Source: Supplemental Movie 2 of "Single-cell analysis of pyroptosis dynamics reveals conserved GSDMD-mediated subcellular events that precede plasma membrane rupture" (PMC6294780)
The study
The authors trigger pyroptosis, a lytic form of cell death driven by inflammatory caspases, in primary mouse macrophages and follow single cells by live spinning disk confocal microscopy. They compare its morphology with necroptosis, another lytic death.

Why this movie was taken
It is the pyroptosis half of that comparison. Bone marrow-derived macrophages from C57BL/6J mice carrying a functional NLRP1b allele were given Bacillus anthracis lethal toxin (LeTx), which activates the NLRP1b inflammasome. Single panel. Grey: apparently transmitted light (DIC). Blue: apparently cholera toxin subunit B-Alexa 647, labelling the plasma membrane (single plane). Green: Sytox Green in the medium, a dye that marks cells whose plasma membrane has lost integrity (maximum projection). Time zero is the start of imaging, which began at stimulation. The clock runs 00:00 to 02:28, apparently h:min, over 149 frames, so about 1 min per frame; the caption says 3 min, so the interval is unsure. Scale bar 10 µm.

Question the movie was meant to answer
How do the cell's shape, outline and attachment to the surface behave over time, relative to any Sytox Green signal?

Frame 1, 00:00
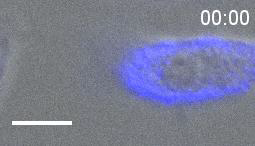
The cell is a bone marrow-derived macrophage, a phagocyte that spreads on its substrate through actin-based protrusions and adhesions while its intact plasma membrane maintains ion gradients and volume. Lethal toxin is about to test that membrane. From other work, protective antigen carries lethal factor through endosomes into the cytosol, where it cleaves NLRP1b. The proteasome then degrades the destabilised N-terminal part, freeing a C-terminal fragment that activates caspase-1. Caspase-1 cuts gasdermin D, whose N-terminal fragments form membrane pores. The question is how shape and attachment change around the moment Sytox Green can enter and bind nucleic acid.

At stimulation the macrophage is still intact: no Sytox signal appears in it. It is elongated, about 11 µm across and more than 20 µm long, continuing out of view, which fits a spread, attached cell. Cholera toxin B, which binds the ganglioside GM1, labels a broad band around a weakly labelled, granular centre. The band's width probably reflects sloping or folded peripheral membrane, perhaps with some endocytosed label, and the centre probably holds the nucleus and surrounding organelles. A neighbouring cell just enters the opposite side of the field. Toxin entry and NLRP1b processing take time, so this serves as the pre-lytic baseline.

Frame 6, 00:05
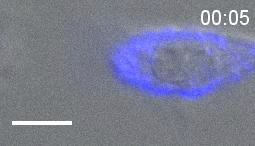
The macrophage is still alive and motile: it remodels its edge and shifts its body while its membrane keeps Sytox out. Its blunt end advances by about 1.4 µm, mostly after 00:03, while the opposite end narrows into a tapered extension. This polarity fits slow crawling, in which actin polymerisation pushes the front and actomyosin draws in the rear, although neither is labelled here. The neighbour's edge leaves view before most of this displacement, so a common stage drift is not the simplest explanation, though some drift remains possible.

Along one flank, a weakly labelled sheet of membrane extends around 00:02 to 00:03 and is gone by 00:04, probably a ruffle folding back or leaving the single focal plane. The weakly labelled centre becomes rounder, perhaps as the nucleus and organelles are repositioned.

Nothing here indicates lysis. Inflammasome activation may be under way, but this movement looks like ordinary macrophage behaviour, and small, Sytox-impermeant pores cannot be excluded.

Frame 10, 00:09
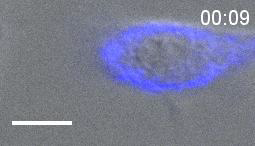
The macrophage keeps crawling with its membrane still closed to Sytox, so the lethal toxin has not yet produced detectable lysis. Its blunt end advances steadily by another 1.8 µm or so, and the whole body moves about 1 µm sideways while staying roughly 12 µm wide. That constant width argues against swelling or rounding up, although a single membrane plane cannot measure volume. With no neighbour left as a reference, some stage drift could contribute.

The granular centre, probably nucleus and organelles, moves forward at least as far as the leading edge, as if the cytoskeleton were carrying it along. Faint cholera toxin B signal persists beside it toward the tapered end, perhaps endocytosed label or membrane above or below the nucleus.

From 00:06 a thin, faint process is clearer beside one flank, fading at 00:08 and visible again at 00:09. It is probably a filopodium or retraction fibre near the focal limit, hinting at continued contact with the substrate, though adhesions are unlabelled.

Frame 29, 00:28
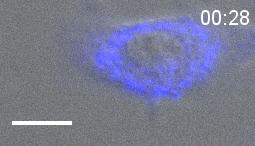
The macrophage stops making net progress and becomes more compact, while its membrane still excludes Sytox. Its tapered rear shortens mostly between 00:09 and 00:15, leaving a blunt-ended body about 21 µm long. This could be actomyosin drawing in the tail, but faint cholera toxin B signal persists beyond the new rear edge, so part of the extension may simply have left the focal plane. The front now wavers by about 1 µm, so the earlier steady crawl was only a brief phase.

The body widens modestly to about 13 µm, probably redistribution from the shortened axis rather than clear swelling. Faint membrane ahead of the front and a recurring thin process suggest it remains spread and attached.

Cholera toxin B signal builds up beside the granular centre, clearest from 00:25. Endocytosed GM1-bound label collecting near the nucleus is likely, though membrane folding or a focal shift could contribute. The macrophage shows no sign of lysis yet; upstream NLRP1b signalling is not visible here.

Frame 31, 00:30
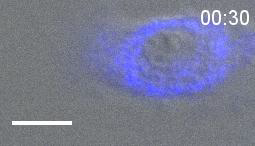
The macrophage abruptly draws in its former front and becomes rounder, still without Sytox entry. Over two minutes that end recedes by about 3 µm, while the opposite end moves outward by only 1 to 2 µm. The labelled outline therefore shortens from roughly 21 to 19 µm as its width stays near 13 µm. The granular centre shifts the same way by an intermediate distance, so rigid stage drift alone cannot explain the change.

Dim cholera toxin B signal remains where the front had been, suggesting a thin, spread margin stays behind as the thicker cell body pulls back. Actomyosin contraction or local loss of adhesion could do this, but neither is labelled. A focal shift to a higher, narrower section could also contribute, since the granular centre now looks more sharply defined.

This may be ordinary repolarisation or an early response to the toxin. Without widening or Sytox uptake, it is not evidence of pyroptotic swelling or lysis, and the dim margin argues against full detachment.

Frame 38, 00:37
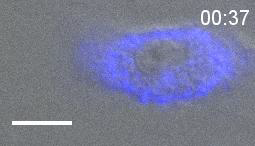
The macrophage reverses its brief rounding and spreads out again, so the contraction at 00:30 now looks more like ordinary shape cycling than the start of collapse. The tapered end reaches outward first, peaks around 00:34 to 00:35, then partly withdraws. The former front re-extends by 00:32 and advances again by 00:36 to 00:37, about 2.5 µm in all. The labelled outline lengthens from about 19 to 22 to 23 µm while its width stays near 13 µm, which gives no sign of isotropic swelling. Dim membrane still extends beyond the front, consistent with continued attachment, and small bumps on one flank come and go, probably ruffles.

The weakly labelled centre now resolves into an indented, kidney-like shape, probably the nucleus, with a cholera toxin B patch in its concavity. That position suits perinuclear endosomes or Golgi, where internalised GM1-bound toxin is known to travel.

Sytox remains excluded, so any inflammasome signalling has not yet caused detectable loss of membrane integrity.

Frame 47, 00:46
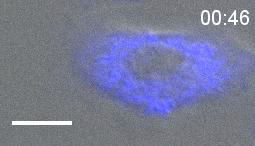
The macrophage keeps reshaping its surface, now toward one flank, while its membrane still excludes Sytox. Faint cholera toxin B signal appears beyond the flank around 00:42 to 00:44. A brightly labelled, ragged bump grows at its edge from about 00:44, reaching roughly 5 µm across and 2 µm outward by 00:46. It is probably a ruffle or small pseudopod: it is filled with label rather than forming a smooth, clear balloon, though an early bleb cannot be excluded. Away from the bump, the body is no wider than before, giving no sign of global swelling. Dim membrane persists beyond both ends, consistent with a spread, attached cell.

The presumed nucleus shifts about 1 to 2 µm between 00:44 and 00:46, and the body's end farther from it recedes modestly, perhaps through cytoskeletal repositioning. Its indentation softens to an oval, so the kidney shape probably depended partly on orientation or focal height. The nearby cholera toxin B patch becomes more diffuse, consistent with dispersing endosomes or a focal shift.

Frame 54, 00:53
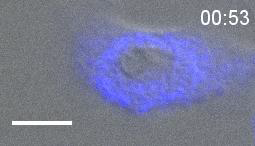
The macrophage continues its cycle of extension and withdrawal with its membrane still closed to Sytox, so nearly an hour of toxin exposure has produced no detectable lysis. The flank bump loses its strong label within a minute, and that margin then broadens and re-forms, ending in a smaller point. This turnover favours ruffling, although blebs can also retract within minutes.

The tapered end pushes out by 00:50, with ragged, brightly labelled membrane at its margin, then the thicker body pulls back by several micrometres by 00:53. The presumed nucleus follows, moving about 2.5 µm toward the opposite end after 00:48, probably carried by actomyosin-driven flow of the cell body; some stage or focal drift could add to this.

The bright outline is now more compact, about 19 µm long, but no wider than before, so this is not clear swelling. Dim membrane remains beyond both ends, suggesting thin, still-spread margins and, as at 00:30, contraction of the body rather than detachment.

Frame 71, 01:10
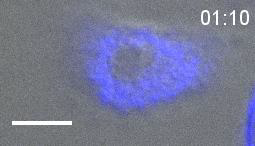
The macrophage still excludes Sytox after 70 minutes with lethal toxin, but it becomes more compact and its internal layout changes. A dim extension beyond the narrower end, long at 00:56, shrinks from 00:59 and is nearly gone by 01:10. This is probably tail retraction, although thin membrane could have left the focal plane. Dim membrane remains at the opposite end, so it is not clearly detached. The body stays 13 to 14 µm wide and about 19 µm long, without smooth balloons or global swelling.

The presumed nucleus loses its indentation, appears tilted around 01:07 and ends rounder, about 7 by 6 µm, near the broad end. Rotation or a changed focal height could explain this, as could altered cytoskeletal tension; it is not a specific sign of death.

Cholera toxin B now fills the cytoplasm beside the nucleus almost evenly, probably as internalised GM1-bound toxin accumulates in endosomes. The sharp, strongly labelled edge of a second cell, on the side of the macrophage opposite the first neighbour, appears briefly at 00:55 and stays in view from about 01:01, probably by spreading or crawling, though drift may contribute.

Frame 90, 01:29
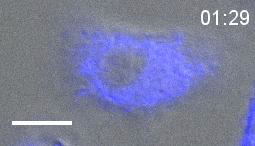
The macrophage spreads and puts out small projections again, so the compact form at 01:10 was not a step toward rounding up. Its labelled outline cycles until about 01:26, when the narrow end reaches outward. By 01:29 several short, pointed projections mark both ends, and the outline is about 22 µm long and 13 µm wide. These are probably small ruffles, filopodia or retraction fibres, which suggests an active cortex and continued attachment. No smooth balloon forms and Sytox stays out, so lysis is still undetected, although small pores remain possible.

The presumed nucleus tilts into an oval around 01:16 to 01:20, then rounds up again without lasting swelling, consistent with rotation or a focal shift.

Cholera toxin B in the cytoplasm beside the nucleus now nearly matches the margin. Ongoing endocytosis is likely, but a focal plane closer to the ventral membrane could look similar. A third neighbour's membrane works at the edge of the field from about 01:23: it shows a labelled ring about 6 µm across at 01:24, then curved folds up to 01:29. A ruffle closing into a cup is likely, and because the ring lasts only about a minute it is a weak case for a pyroptotic balloon.

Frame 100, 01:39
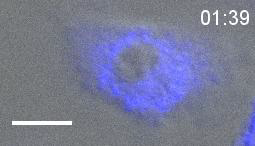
The macrophage draws its thicker body inward again while thin margins stay spread, and its membrane still excludes Sytox after 99 minutes with lethal toxin. The short projections at both ends fade early. From about 01:36 the strongly labelled body pulls back from the end nearer the nucleus by 2 to 3 µm, losing most ground by 01:39. It shortens from about 22 to 19 µm, with its width still between 13 and 14 µm. Dim cholera toxin B signal still reaches beyond both ends, so the cell looks compacted rather than detached, probably through actomyosin contraction, although a higher focal plane could exaggerate this.

One flank stays active: a point forms at 01:31 and flattens within a minute, then a ragged bulge appears there around 01:36. This fits ruffling better than a smooth pyroptotic balloon.

The presumed nucleus elongates obliquely around 01:34 to 01:37, then rounds again about 2 µm from its starting position without lasting swelling. The folded membrane of the neighbour at the field edge leaves view, so that cell's state stays unresolved.

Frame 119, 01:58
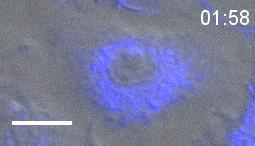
The macrophage keeps cycling between spread and compact shapes nearly two hours into lethal toxin, and still excludes Sytox. It re-extends by 01:42, sends out a blunt, strongly labelled lobe at its narrow end by 01:45, then gathers in again by 01:48. Its margin turns ragged and pointed around 01:55 but is smoother by 01:58, when the strongly labelled body is still about 16 µm long and 13 to 14 µm wide. This reversible activity favours ruffling and actomyosin contraction over irreversible swelling. A small, paler rounded area at the margin at 01:55 could be a ruffle fold, vacuole or brief bleb. Dim membrane around the body suggests continued attachment.

The presumed nucleus indents at 01:42 and ends as a transverse oval, again without lasting enlargement.

Neighbouring cells enter from several sides, with raised edges visible in transmitted light. Arrival from different directions argues against simple drift and suggests spreading or crawling, though toxin-induced swelling or flattening of these cells cannot be excluded. None shows detectable Sytox.

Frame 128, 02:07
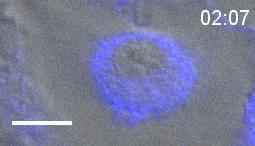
The macrophage becomes rounder and smoother, while Sytox still stays out. Until 02:02 its margin is ragged, with dim membrane beyond both ends. From 02:04 the outline fills out, and by 02:06 to 02:07 it is smooth and domed, with a small pointed foot. Its short axis grows from about 13.5 to 15 µm while its long axis shrinks from about 19 to 18 µm, so its area in this plane rises by only about 6% and stays within the range of the past hour. Redistribution of the body is therefore enough to explain the change. The dim margins fade only in part, either withdrawn or left outside the focal plane, and the foot suggests some remaining contact.

Cholera toxin B signal thins in the cytoplasm beside the nucleus and concentrates in a clearer rim. Dilution by incoming water could do this, and so could a focal plane higher through a rounder cell. The presumed nucleus moves toward one margin, looks coarser and measures about 8.5 by 6.5 µm, only modestly larger.

Early swelling through small gasdermin D pores, which could pass ions before Sytox entry is detectable, remains possible, but the outline gives it little support, and earlier compact phases reversed.

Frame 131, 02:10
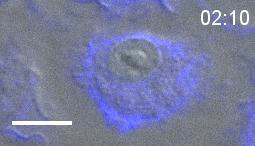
The macrophage now loses membrane integrity: faint Sytox stands out in its nucleus at 02:10, above all its earlier fluctuation, while the body broadens and the contents of its cytoplasm become distinct. Gasdermin D pores probably admit the dye, although they are not labelled. The smooth dome ends by 02:08, when the margin is ragged again with dim membrane on both flanks. By 02:10 the strongly labelled outline is about 20 µm by 16 to 17 µm, roughly a fifth more area than at 02:07. Broadening therefore begins within about two minutes of detectable Sytox, too close to say which comes first.

The cholera toxin B rim narrows in places and the cytoplasm turns granular from 02:09, as if water influx were separating organelles. The nucleus rounds to about 8.5 by 7 µm and its interior gains strong relief, perhaps from rearranged chromatin or a prominent nucleolus. Neighbours' edges sharpen too, so a focal shift may contribute to this texture, though it would not readily make Sytox appear in a projection through depth. In a companion movie, another lethal toxin-treated macrophage shows the same crisp round nucleus and granular cytoplasm as its mitochondrial signal collapses and Sytox first appears.

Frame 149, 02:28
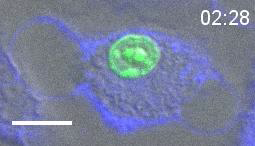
The macrophage now dies by pyroptosis: its membrane passes Sytox while the body stays spread and apparently anchored. Nuclear Sytox brightens steadily to 02:28 without levelling off. This gradual filling suggests limited leakage, probably through gasdermin D pores, rather than one sudden rupture. The dye outlines the nuclear rim and internal clumps, likely heterochromatin, in a nucleus still about 8.5 by 7 µm.

The body keeps broadening until about 02:14, to roughly 300 µm², 40% above 02:07 and beyond its earlier cycles, then holds. Its edge quietens; in other work, macrophage movement stops as dye enters (PMC5682879).

A clear balloon follows on one flank, first a dim patch at 02:13, about 5 µm across at 02:14 and 10 to 11 µm by 02:21, when growth stops. A second, 5 µm across and apart from the body at 02:13, grows toward it, meets it around 02:21 beside a gap in the cholera toxin B rim, and reaches about 13 µm. Both probably arise outside this plane, although a neighbour could have made the second. Water influx probably lifts membrane from the cortex, leaving organelles behind. Neither balloon visibly bursts, so full rupture is not seen.

The pointed foot moves less than 1 µm, consistent with retained attachment.

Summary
Lethal toxin acts on NLRP1b, and from other work this leads through caspase-1 to gasdermin D pores; none of these steps is labelled here. For about two hours the macrophage behaves like a living, attached phagocyte. It crawls, ruffles, and alternates between compact (00:30, 00:53, 01:39) and spread (00:37, 01:29) shapes while Sytox stays out. These cycles reverse, and untreated macrophages in companion movies also keep ruffling, so they are probably actomyosin-driven and not early death.

From 02:04 to 02:07 the outline becomes smoother and rounder with only about 6% more area. From 02:08 the body broadens, the cytoplasm turns granular and the nucleus rounds. Nuclear Sytox is detectable at 02:10 and brightens steadily to 02:28, reporting lost membrane integrity. The body reaches about 300 µm² by 02:14, 40% above 02:07, and then holds. A clear balloon rises on one flank from 02:13 to 02:14, probably through water influx separating membrane from the cortex. By 02:28 a flat-looking, granular body persists between two balloons, with its nucleus in place.

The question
The movie answers partly. Shape changes before Sytox are reversible, and no clear swelling precedes it. Broadening and Sytox entry start within about two minutes of each other (02:08 to 02:10), so neither clearly leads. The balloons become clear afterwards. The flank balloon grows from about 5 µm at 02:14 to 10 to 11 µm by 02:21 and stops. The second starts apart from the body, meets it around 02:21 and reaches about 13 µm; its origin is uncertain. The body neither shrinks into a ball nor visibly floats away, and its pointed foot moves less than 1 µm after 02:10, consistent with retained attachment. In the companion necroptosis movie the macrophage instead rounds into a ball by about 01:54, and Sytox appears only at 02:21. This fits other reports that pyroptotic cells stay attached with flattened cytoplasm (PMC5752838). Adhesions, height and volume are not measured, so flattening remains an inference. One cell and one membrane plane cannot establish the exact order or its generality.

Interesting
1. The macrophage's edge stays active until minutes before Sytox entry. Area exchanged at the outline is about 25 to 33 µm² per minute for most of the second hour, 22 in the ten minutes before entry and 16 after 02:12. Commitment may therefore be switch-like, with earlier small pores repaired or absent. I am moderately sure of the timing, not the cause. Calcium and caspase-1 reporters, with and without ESCRT-III inhibition, would test it.

2. The balloons exclude granular cytoplasm and have thin cholera toxin B rims, while label is denser where they meet the body. At 02:28 the larger balloon faces a gap in the body's rim. A cortical or organelle meshwork may hold the body's contents back while fluid passes through. Neither balloon visibly bursts by 02:28; in other macrophages, ballooned membrane persists when NINJ1 is missing or glycine blocks its clustering (PMC9754625), so leakage here may precede NINJ1-driven rupture. The clearing is evident; its cause and the connection are uncertain. Actin and cytosolic reporters, z-stacks, photobleaching across the neck and Ninj1 deletion would test these ideas.

3. The nucleus rounds by 02:10 and stays about 8.5 by 7 µm as Sytox fills it, without obvious condensation or great swelling. Its lamina may resist osmotic change, or equilibration may be rapid. I am fairly sure of the in-plane size only. Three-dimensional imaging with a histone reporter and lamin A/C depletion would test this.

